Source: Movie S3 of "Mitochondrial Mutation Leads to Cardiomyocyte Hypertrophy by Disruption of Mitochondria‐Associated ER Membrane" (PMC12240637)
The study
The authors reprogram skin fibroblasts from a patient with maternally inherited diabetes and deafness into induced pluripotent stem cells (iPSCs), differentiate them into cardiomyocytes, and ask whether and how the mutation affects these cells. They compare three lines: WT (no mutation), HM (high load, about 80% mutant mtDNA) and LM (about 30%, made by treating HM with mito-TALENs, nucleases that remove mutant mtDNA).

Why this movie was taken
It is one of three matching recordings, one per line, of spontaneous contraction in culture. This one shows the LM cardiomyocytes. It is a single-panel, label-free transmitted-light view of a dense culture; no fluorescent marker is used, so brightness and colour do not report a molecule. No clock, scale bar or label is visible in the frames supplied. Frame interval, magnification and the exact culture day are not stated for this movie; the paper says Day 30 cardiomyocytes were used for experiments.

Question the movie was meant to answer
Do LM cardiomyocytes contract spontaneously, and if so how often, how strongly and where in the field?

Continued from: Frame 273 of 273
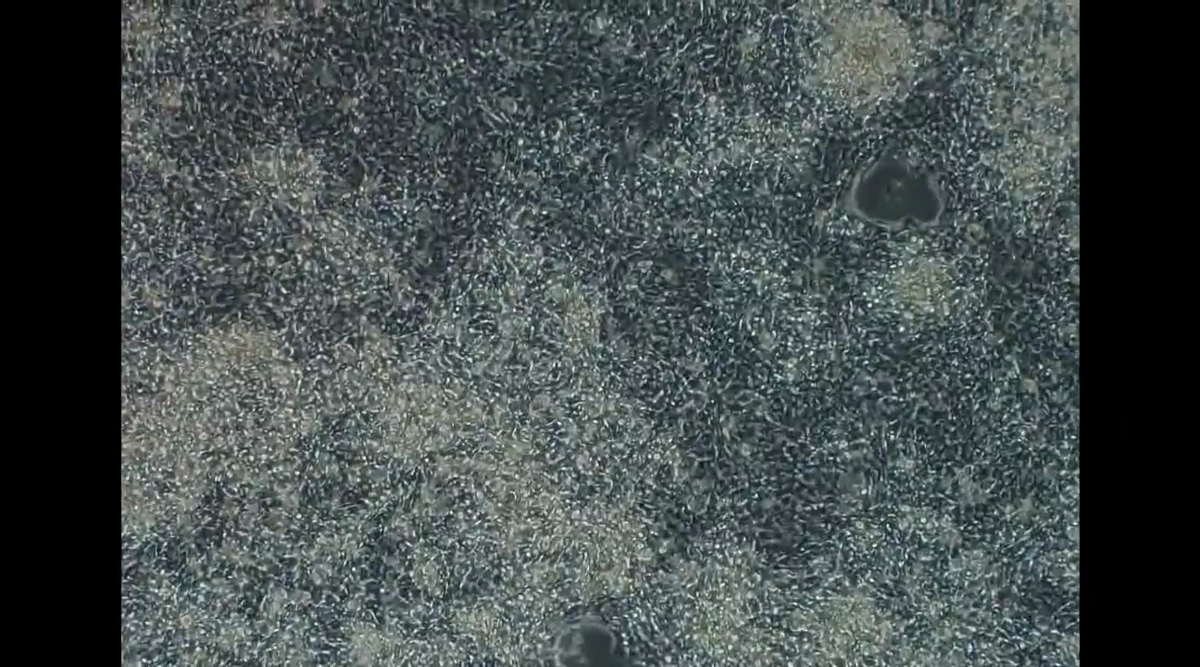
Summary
These LM cardiomyocytes beat rhythmically across the whole field. The sheet completes seven beats and most of an eighth over frames 3–273, about 36 frames apart; every region sampled shows the same seven complete cycles. Each beat starts in the corner diagonally opposite the lobed body, where turning points fall near frames 20, 56, 91, 128, 163, 199, 234 and 270, and reaches the cells around the lobed body about ten frames later. Relaxation follows the same order. Cells move toward the leading corner, by up to about 0.9% of the field's width there and as little as 0.2% elsewhere, then return almost exactly, with no contracture or tearing. The lobed body is carried along and recoils; its late loss of a clear notch is probably compression, since it persists between beats.

In iPSC-derived cardiomyocytes generally, pacemaker currents trigger action potentials, calcium release drives actin–myosin shortening, and SERCA and sodium-calcium exchange restore relaxation. The regular, reversible motion fits that cycle. Myosin and SERCA need ATP, so these cells supply enough for unpaced beating at about 30% mutant mtDNA, though neither calcium nor ATP was measured. Beating alone is a weak test of rescue: the matching HM culture beats too, and other m.3243A>G cardiomyocytes with about 80% mutant load also contracted (PMC9406376).

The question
Largely answered for this field. LM cardiomyocytes contract spontaneously and throughout the view. How often: every 35.7 frames on average; if playback were real time at 30 frames per second (my assumption), roughly 50 beats per minute. How strongly: displacement is steady from beat to beat, but it is not force, and without a scale it has no absolute size. Where: it is largest and earliest in the corner opposite the lobed body; the true origin may lie outside the field.

In the matching recordings, WT cells beat about every 20 frames and HM cells about every 39. If all three share one frame interval, this LM culture is much slower than WT and slightly faster than HM. Most sampled regions there move by only about an eighth as much of the field, near the limit of measurement. Magnification and attachment may differ, so this does not show that LM cells are stronger. One field per line cannot establish an effect of mutant load.

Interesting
1. The beat interval hardly varies, by a frame or two, close to the timing limit because the file repeats about two of every five images. This could mean one dominant pacemaker region drives coupled cells. I am confident of the regularity, not of its cause. Voltage or calcium mapping, with gap-junction block, would test it.

2. A mechanical wave crosses the field in about 11 frames, almost a third of the beat cycle. It may follow electrical conduction, but in other iPSC-cardiomyocyte sheets the order of contraction did not always match the order of excitation (PMC7511828), and passive pulling adds delay. I am confident of the wave, not that its speed is conduction velocity. Simultaneous voltage imaging and motion tracking would decide.

3. The left-hand granular region is stretched by about 2% in area during the outward movement and hardly compacts afterwards, whereas the leading corner and the areas above the granular region and beyond the lobed body later become about 1% more compact than at rest. The granular cells may be weaker, later-firing or non-muscle cells pulled by neighbours. I am moderately sure of the strain pattern, not of cell type. Stage motion cannot explain it, because regions move by different amounts at different times. Troponin staining after strain mapping would separate active from passive cells.

